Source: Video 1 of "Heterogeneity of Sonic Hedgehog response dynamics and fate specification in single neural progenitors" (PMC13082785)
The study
The authors film living zebrafish embryos carrying two transgenic reporters, one for Shh response and one for cell fate, track single neural progenitors, and ask how the Shh response of a cell relates to the fate it takes.

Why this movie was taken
It is an example dataset for tracking cells and assigning fates. Blue: nuclear h2b-EBFP2, from mRNA injected into one blastomere at the 8- to 16-cell stage, so labelling is mosaic. Red: ptch2:kaede, the Shh response reporter, its Kaede photoconverted from green to red by the 405 nm laser during imaging. Green: nkx2.2a:mgfp, a membrane-tagged GFP fate reporter. Colours are inferred from the methods. No drug treatment is mentioned. Upper panel: top view; lower panel: cross-sectional view; both are 3D-rendered maximum projections from confocal stacks, typically 6 min apart, at 28°C. Printed clock (hh:mm) 08:30 to 17:24, probably hours post-fertilisation. Scale bars 10 µm. The file has more frames than expected stacks, so some may repeat.

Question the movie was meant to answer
When and where do the Shh response and nkx2.2 reporters appear as the neural tube forms, and how do the labelled cells move?

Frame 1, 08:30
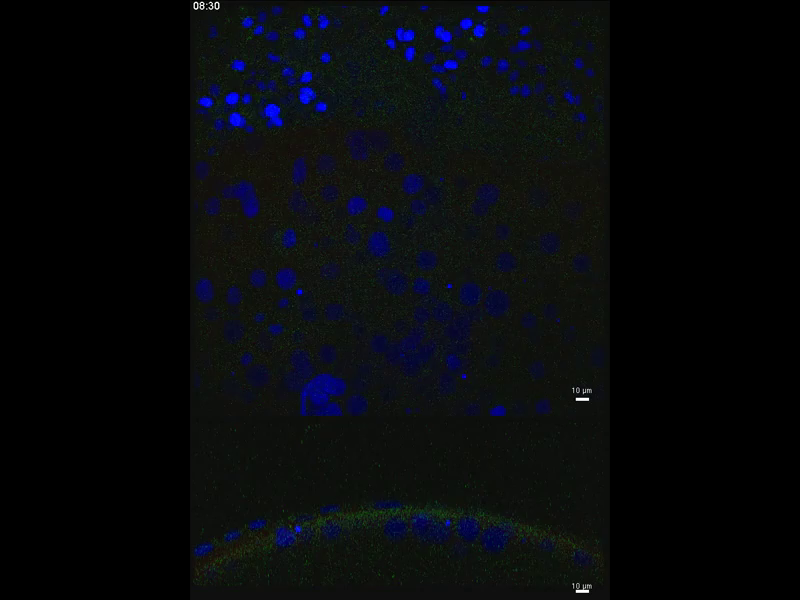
The neural plate of a zebrafish embryo is about to fold into a neural tube while its progenitors choose their fates. From work in zebrafish and other vertebrates, Shh from the axial mesoderm, and later the floor plate, activates Smoothened and Gli in overlying cells. Gli turns on *ptch2*, a feedback target, so ptch2:kaede reports the response, while nkx2.2a:mgfp outlines cells switching on a ventral fate gene that needs strong Shh signalling. Kaede is stable, so its signal reflects accumulated response and lags behind signalling. Tracking h2b-EBFP2 nuclei lets each cell's response be compared with its fate as it moves.

If the clock gives hours post-fertilisation, 08:30 is late gastrulation, when convergence and extension are normally narrowing the neural plate. The tissue is still a shallow arch over the yolk, with no keel or tube in cross-section. Small bright nuclei at one end are probably deep embryonic cells, possibly neural progenitors. Flattened nuclei on the outer surface probably belong to the enveloping layer; the larger, dimmer nuclei beneath could include yolk syncytial nuclei. Labelling is mosaic, so gaps need not lack cells. Neither reporter marks distinct cells: the faint diffuse haze is probably background, so Shh response and nkx2.2a expression are not yet detectable here.

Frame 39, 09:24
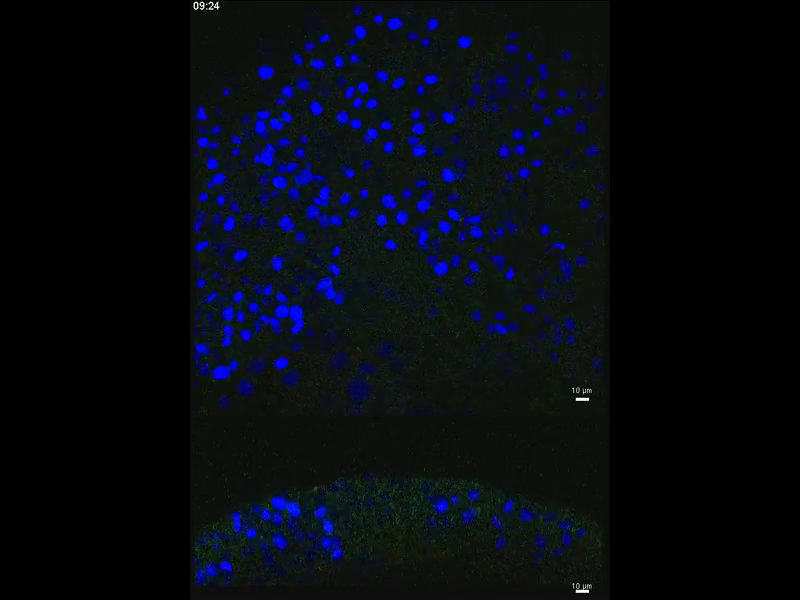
A sheet of small-nucleated embryonic cells has advanced across most of the field, about 150 µm in 54 minutes, and is already narrowing as it comes: labelled cells on both flanks drift roughly 20 µm toward a line between them. This is probably late epiboly, the spread of the deep cells over the yolk, overlapping with the start of convergence; axial stretching is also measurable by the last part of the interval. The larger, dimmer nuclei ahead move the same way but more slowly, so the cells close on them. Shared drift or rotation of the embryo may account for much of the total travel, but not for this closing gap or for flanks moving toward each other.

In cross-section, a thin layer over the yolk gives way to tissue several nuclei deep, mostly because thicker tissue has arrived, rather than through local proliferation. Hazy tissue spans the gap between the two labelled groups, so unlabelled cells probably lie there. The thin arch described earlier was therefore probably territory ahead of these cells, not a representative neural plate.

Neither ptch2:kaede nor nkx2.2a:mgfp yet marks distinct cells, so these movements precede detectable reporter signal.

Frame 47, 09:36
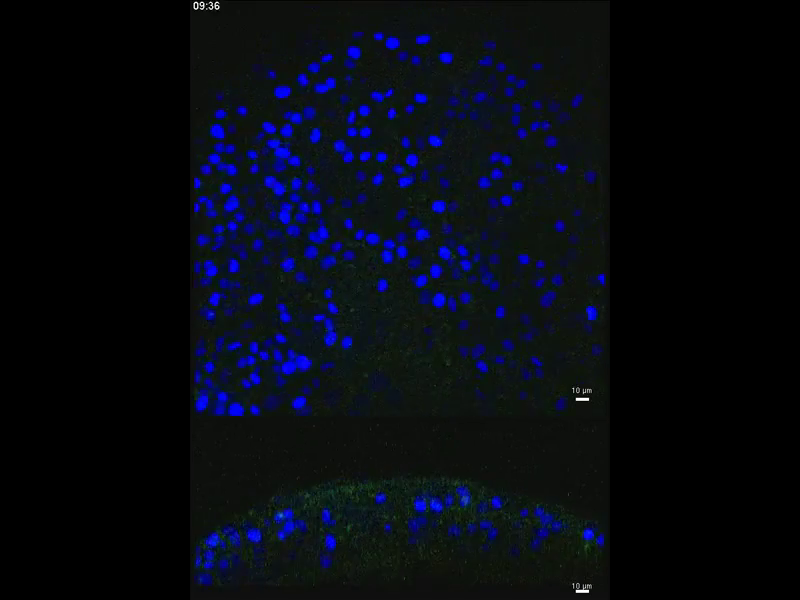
Convergence and extension now dominate: labelled cells on both flanks keep closing on a shared midline while the tissue lengthens. In 12 minutes, outer nuclei on the densely labelled flank travel roughly 10-12 µm inward and those on the sparsely labelled flank 16-20 µm, and new nuclei enter at both lateral edges. The projected sheet narrows by about a tenth. Along the axis, leading cells advance about 25-35 µm against about 10-17 µm for those at the rear, so the sheet is stretching as well as travelling. Whole-embryo drift cannot bring opposite flanks together or stretch the sheet, so I now give convergence and extension more weight, and epiboly less, than in my last note.

In zebrafish gastrulae, Wnt/PCP-guided migration and mediolateral intercalation drive these movements, but cell shapes and neighbour exchange are not resolved here. In cross-section, labelled nuclei now lie in part of the former central gap, through convergence or lengthwise flow; no keel has formed. Neither reporter yet outlines distinct cells, so the progenitors are being rearranged before their Shh response becomes detectable.

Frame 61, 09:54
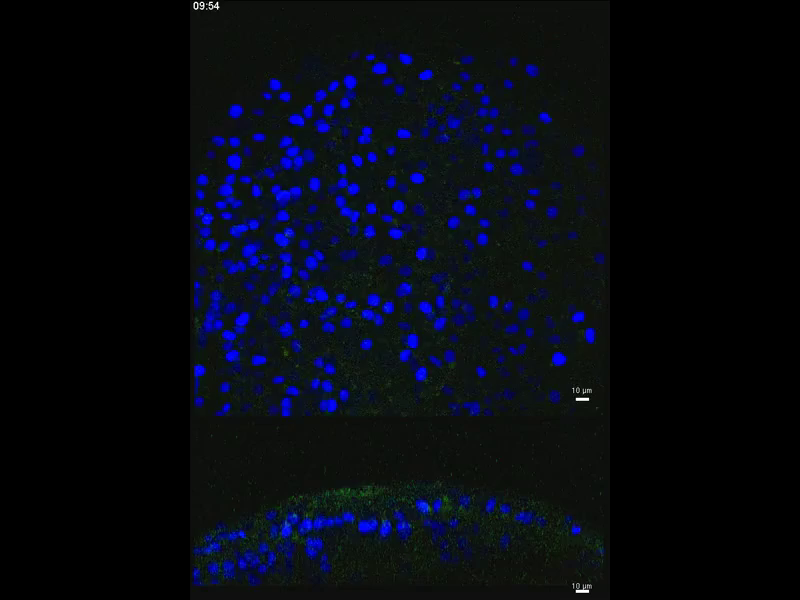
Convergence and extension continue at much the same pace, so the tissue keeps narrowing and lengthening before any neural keel forms. Over 18 minutes, outer nuclei on the densely labelled flank move about 12 µm inward and those on the other about 20-25 µm. This difference need not be drift: inward speed rises steadily with distance from a nearly stationary line, and that line lies nearer the densely labelled side, so more of the sparse flank is in view. The projected sheet narrows by roughly a seventh. Along the axis, leading cells advance about 50 µm and the rear about 16-20 µm, though curvature of the embryo affects these projected distances.

A recognisable central group narrows while largely keeping its neighbours, so its deformation needs little reshuffling of labelled cells; unlabelled cells may be intercalating between them. In cross-section, nuclei now span most of the former midline gap, with more beneath on one side.

The faint GFP-channel haze stays superficial, outlines no cells and lies away from the expected deep midline Shh source, so it is probably background. ptch2:kaede also remains undetectable in individual cells.

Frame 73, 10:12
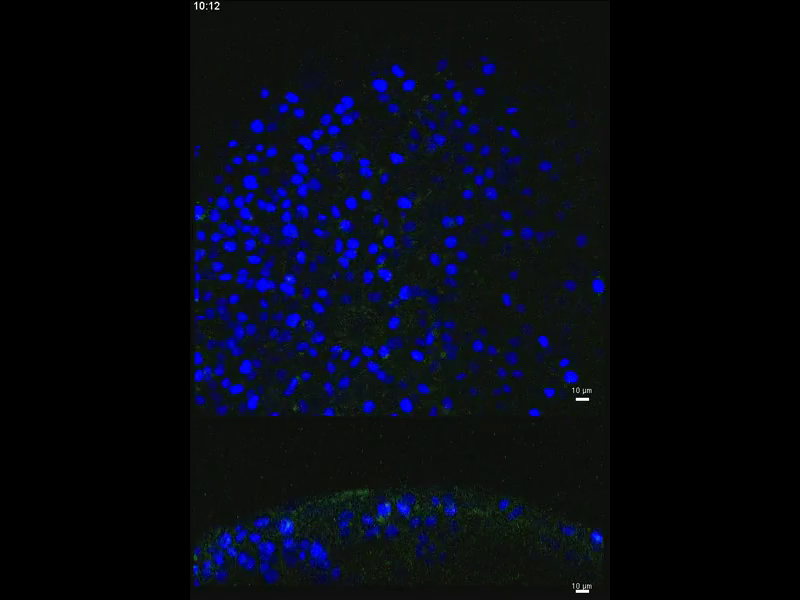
Convergence and extension keep carrying labelled cells toward the midline while the tissue lengthens. Over 18 minutes, outer nuclei on the densely labelled flank move about 11-13 µm inward and those on the other about 16-20 µm, and the projected sheet narrows by about an eighth. Leading cells advance about 35-45 µm and the rear about 8-16 µm, so neighbours spread along the axis as they close across it.

A patch with few labelled nuclei travels with its neighbours and stays open, so it is probably unlabelled tissue rather than a gap that cells are filling.

In cross-section, nuclei near the midline now occupy several depths instead of mainly one row, and a deep group on one flank extends inward. Tissue is still flowing through this view, so this may be arriving tissue as well as stacking. The deep cells may be mesendoderm beneath the neural plate, but no marker separates the layers. At 10:12, probably around the bud stage, there is no keel, and neither reporter convincingly marks individual cells.

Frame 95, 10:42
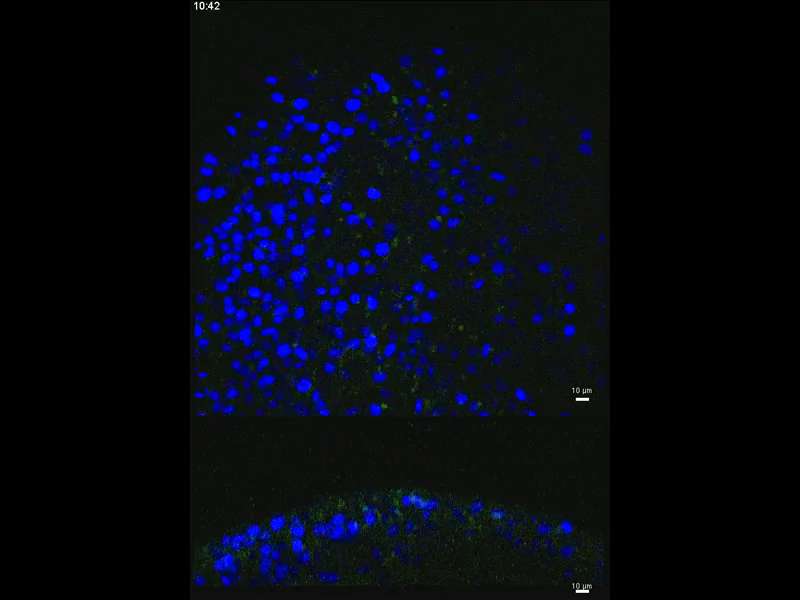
Convergence and extension continue at a similar lateral rate, pulling in most strongly the cells farthest from the midline. Over 30 minutes, outer nuclei on the densely labelled flank move about 15-19 µm inward, those on the sparsely labelled flank about 23-31 µm, and cells near a line between them hardly at all, so the projected sheet narrows by about a fifth. That gradient is what convergence onto one line predicts, and the larger figure belongs to the flank with more tissue in view. Leading cells advance roughly 25-50 µm and the rear about 5-17 µm, so the tissue still stretches, but more slowly than in the last interval.

On one flank, a large nucleus is replaced by two smaller ones that separate along the axis to about 16 µm while travelling inward together. This is probably a mitosis, showing that cells can divide without leaving the collective flow.

In cross-section, fewer labelled nuclei lie beneath the midline, so the layering I described at 10:12 was probably passing tissue rather than early stacking. No keel is evident. Faint GFP-channel specks are more noticeable but outline no cells, so they are not convincing nkx2.2a:mgfp; ptch2:kaede remains undetectable.

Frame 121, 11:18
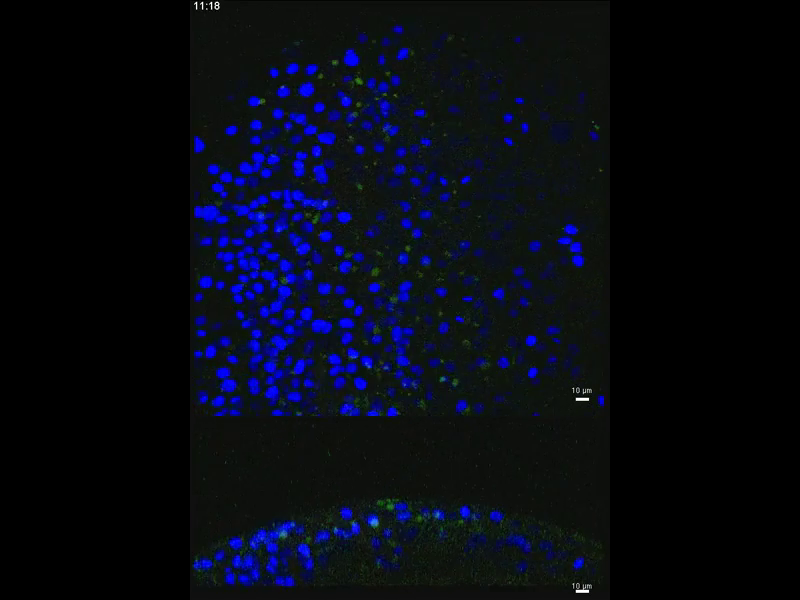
Convergence and extension continue, and dividing cells stay in the flow. On the sparsely labelled flank, two adjacent nuclei round up, then flatten into bars lying across the axis at 11:06, probably metaphase plates, and from 11:12 four small nuclei spread along the axis in their place. This fits two near-synchronous mitoses, probably of related cells, with daughters placed lengthwise, sisters about 16-20 µm apart, which could add slightly to extension. Their group travels about 60 µm inward. A separate cluster of four bright nuclei enters farther out on the same flank at about 11:00, already as four.

Over 36 minutes, outer cells on the sparse flank move about 30-40 µm inward and those on the dense flank about 13-20 µm, while cells near a line between them barely move; the projected sheet narrows by about a fifth. Nuclei toward opposite ends now move apart along the axis, stretching the tissue both ways.

GFP-channel blobs are brighter and persist, but most lie superficially, outline no cells and also appear in the Kaede channel, so broad autofluorescence remains likelier than nkx2.2a:mgfp. ptch2:kaede is undetectable, and no keel has formed.

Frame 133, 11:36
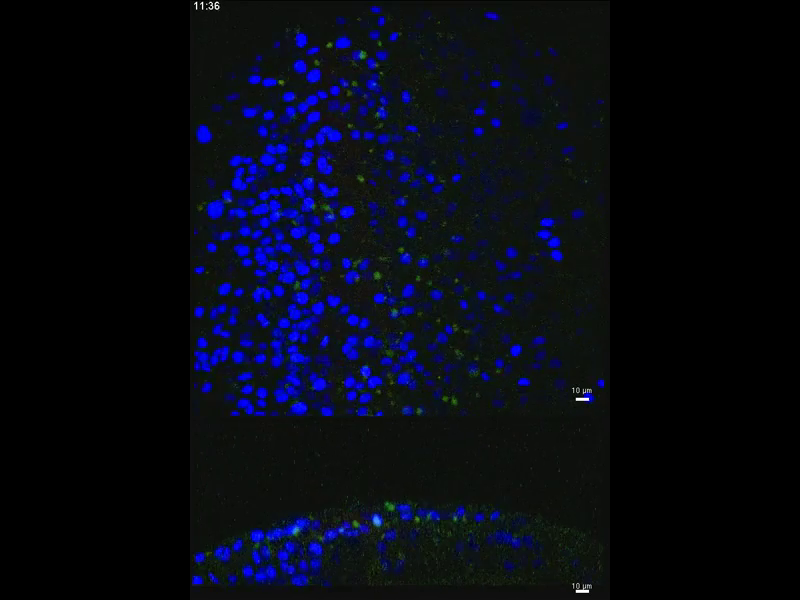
Convergence and extension continue about a nearly stationary middle region, with the two flanks now contributing similarly. Over 18 minutes, cells on the sparsely labelled flank move about 5-17 µm inward and those on the densely labelled flank about 7-16 µm, increasing with distance from the midline, and the projected sheet narrows by about an eighth. Leading cells advance up to about 9 µm while rear cells move 10-15 µm the opposite way, stretching the tissue in both directions.

The four nuclei from the probable paired mitoses travel about 18-23 µm inward, but one of them is already being carried ahead along the axis, its distance from its nearest relative growing from about 16 to 24 µm. Lengthwise stretching therefore begins to separate relatives. The other bright cluster of four farther out keeps its arrangement while moving about 16 µm.

In cross-section the tissue keeps its shallow arch, with no keel. One superficial nucleus persistently coincides with GFP-channel signal, but without the cell outline expected of membrane-tagged nkx2.2a:mgfp. A very faint haze in the ptch2:kaede channel may be appearing near the midline. It could be the first accumulated Shh response or just noise, and it cannot yet be assigned to individual cells.

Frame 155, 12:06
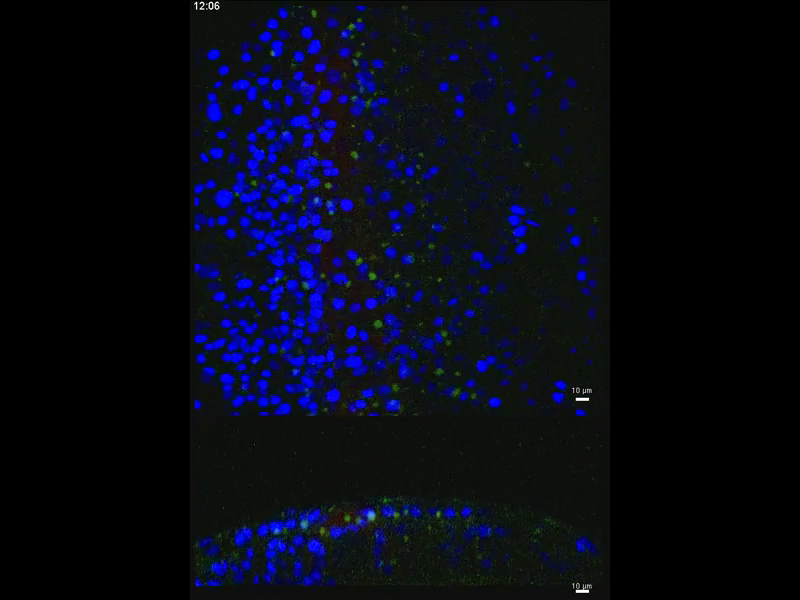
Medial cells now show the first clear Shh response: ptch2:kaede builds steadily into a band along the axis, roughly 35-50 µm wide and occupied by few labelled nuclei. The faint haze I doubted at 11:36 was therefore probably real early signal. Because Kaede must be made, mature and be photoconverted, signalling probably began earlier.

In cross-section, ptch2:kaede lies mainly near the surface, probably in medial neural plate, over a gap between two deep groups of labelled nuclei. That gap may hold unlabelled notochord, a known Shh source, flanked by paraxial mesoderm. On the densely labelled side, nuclei line up beside the band, perhaps along this tissue boundary.

Convergence continues onto this nearly stationary midline: over 30 minutes sparse-flank cells move about 11-36 µm inward and dense-flank cells about 4-15 µm, least beside the band and most far from it, and the projected sheet narrows by nearly a fifth. The probable mitotic progeny share this flow. No keel is evident. GFP-channel spots still outline no cells, so Shh response becomes detectable here before convincing nkx2.2a:mgfp.

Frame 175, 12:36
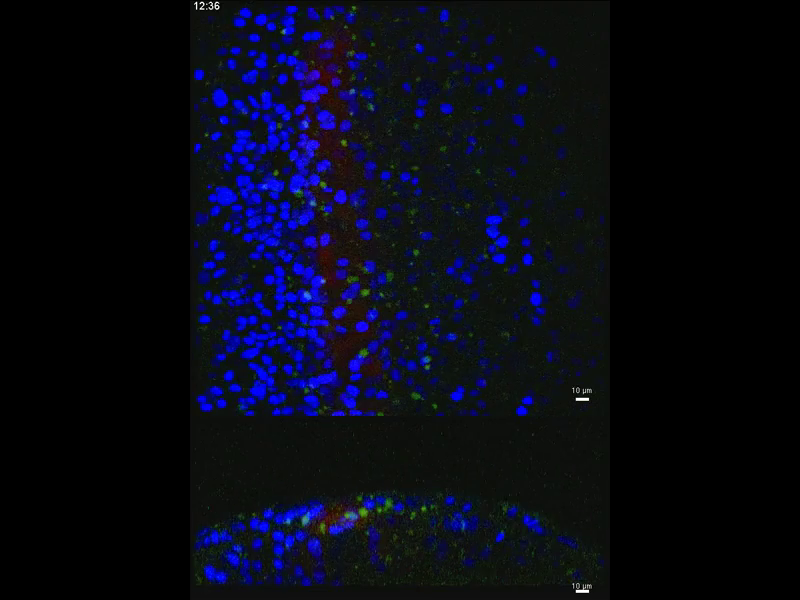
Medial cells keep accumulating Shh response: the ptch2:kaede band nearly doubles in strength and becomes more continuous along the axis, while narrowing to about 35-40 µm. This favours continued reporter build-up in one medial population over recruitment of lateral cells, although convergence could hide some recruitment by narrowing the band. In cross-section, Kaede fills a clearer wedge between superficial nuclei and a few beneath it, probably ventromedial neural plate near the presumed notochord. The few labelled nuclei that overlap the band from above may lie at other depths, so they cannot yet be called responders.

Convergence continues, with dense-flank cells beside the band almost fixed and its outermost cells moving about 15 µm inward. On the sparse flank, inward travel rises from about 8 µm near the band to about 35 µm laterally, so the tissue is being compressed rather than simply shifted. The four probable mitotic progeny move about 26-31 µm, but one now lies about 31 µm along the axis from its nearest relative, so the group is being stretched apart.

The crest begins to rise slightly, but the tissue remains an arch without a keel. GFP-channel spots cluster beside the Kaede wedge but still outline no cells, so nkx2.2a:mgfp is not yet convincing.

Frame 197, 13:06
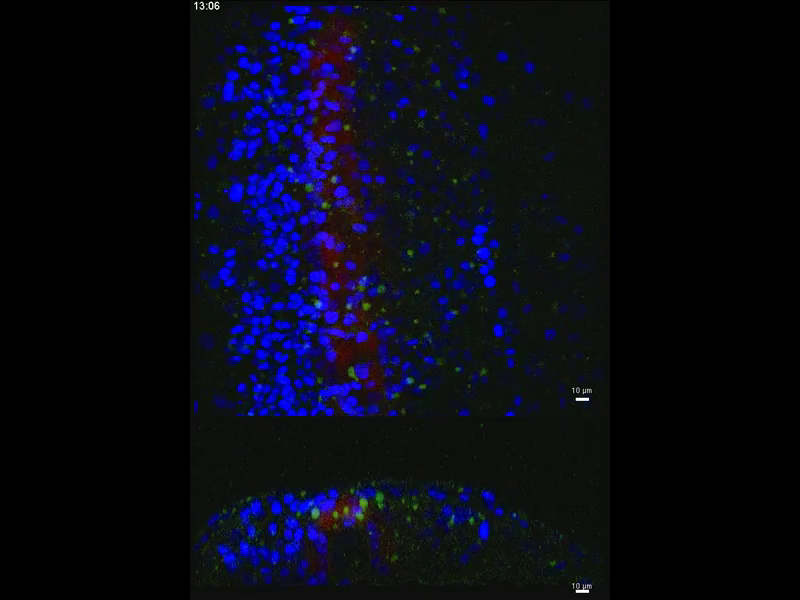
Cells around the presumed notochord now show a paired Shh response: besides strengthening ptch2:kaede in the medial wedge, two faint Kaede columns run down either side of a dark gap about 30 µm wide. Both columns contain or adjoin deep labelled nuclei, so they are probably adaxial cells, the paraxial mesoderm beside the notochord, which elsewhere respond strongly to its Shh. This arch of responders supports a notochord source, though depth blur could exaggerate the columns.

Convergence now compresses both lateral regions against a nearly fixed midline. On the sparse flank, lateral nuclei move about 19-27 µm inward and the probable mitotic progeny about 13-20 µm, three of them keeping close while the fourth stays more than 30 µm along the axis. The separate bright cluster moves about 12-15 µm and draws into nearly one lengthwise row. The densely labelled flank's outer cells move roughly 8-15 µm inward, and its section looks narrower and more stacked. The crest rises about 6 µm, so the plate is probably thickening towards a keel, while lengthwise stretching has fallen to about a quarter of its early rate.

GFP-channel spots beside the wedge still lack cell outlines; nkx2.2a:mgfp remains unconvincing.

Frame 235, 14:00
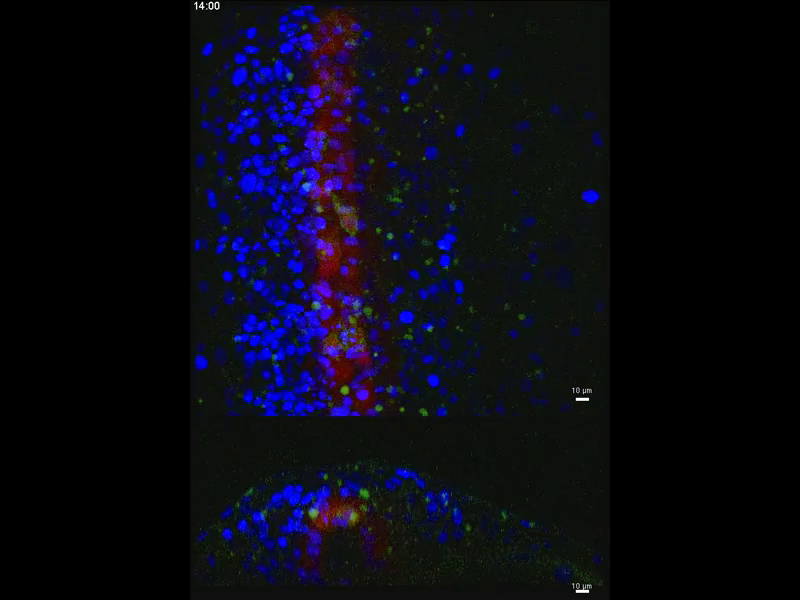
Some medial progenitors now probably switch on nkx2.2a, the first convincing fate signal here. Inside the ptch2:kaede band, faint speckle seen from about 13:12 strengthens into two patches with cell-like borders by 13:48: a spindle-shaped cell or small cluster about 30 µm long, whose signal rises about fourfold above background, and a group whose nuclei sit in an mGFP mesh, as membrane labelling predicts. Unconverted green Kaede could contribute, but equally Kaede-rich neighbours lack these outlines. In section, the signals overlap just above the presumed notochord, fitting high Shh exposure. Detectable response thus precedes detectable nkx2.2a by over an hour, although reporter delays differ. The rounder spots remain probable autofluorescence.

Kaede also strengthens in the paired columns, supporting their adaxial identity. Meanwhile the probable mitotic progeny move about 22-32 µm inward and reach the edge of the Kaede band; three form a lengthwise file, but the fourth lies about 43 µm away. The crest rises roughly 15 µm and the sides steepen, while axial stretching nearly stops, so convergence is now probably building the neural keel. In the zebrafish hindbrain, too, plate-to-keel narrowing proceeds without elongation (PMC12509490).

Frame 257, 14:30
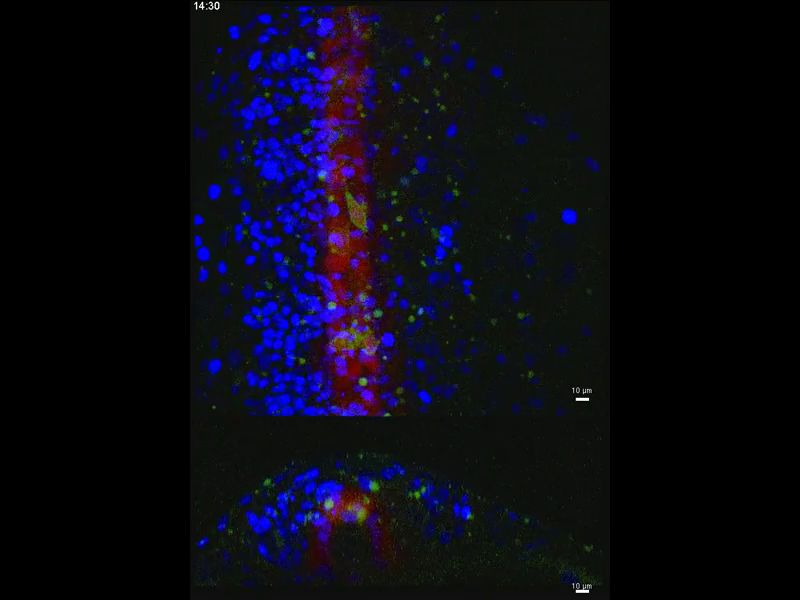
Medial progenitors strengthen the fate signal mainly where it had already appeared. The spindle-shaped mGFP patch becomes brighter and sharper-edged, and now reads as one tapered shape about 33 µm long, which favours a single elongated cell over a cluster. The mesh of the second group also fills in, a faint halo surrounds a nucleus between them, and two dimmer patches persist toward the band's other end. Many Kaede-positive neighbours still lack mGFP, and the haloed cell carries at least as much Kaede as the spindle but only about a third of its mGFP. A detectable response alone therefore does not predict immediate fate expression, and unconverted green Kaede cannot explain the spindle's signal.

In section, mGFP stays within the Kaede wedge above the presumed notochord. Both adaxial columns strengthen, and with the wedge they nearly enclose the dark core, as expected of a central Shh source.

The midline and its spindle drift about 8-10 µm towards the sparse flank, whose cells barely move, so the gap between them still narrows. Dense-flank cells move about 10-16 µm the same way, partly following this drift. The crest rises about 8 µm, the same pace as before 14:00, so the keel keeps building steadily.

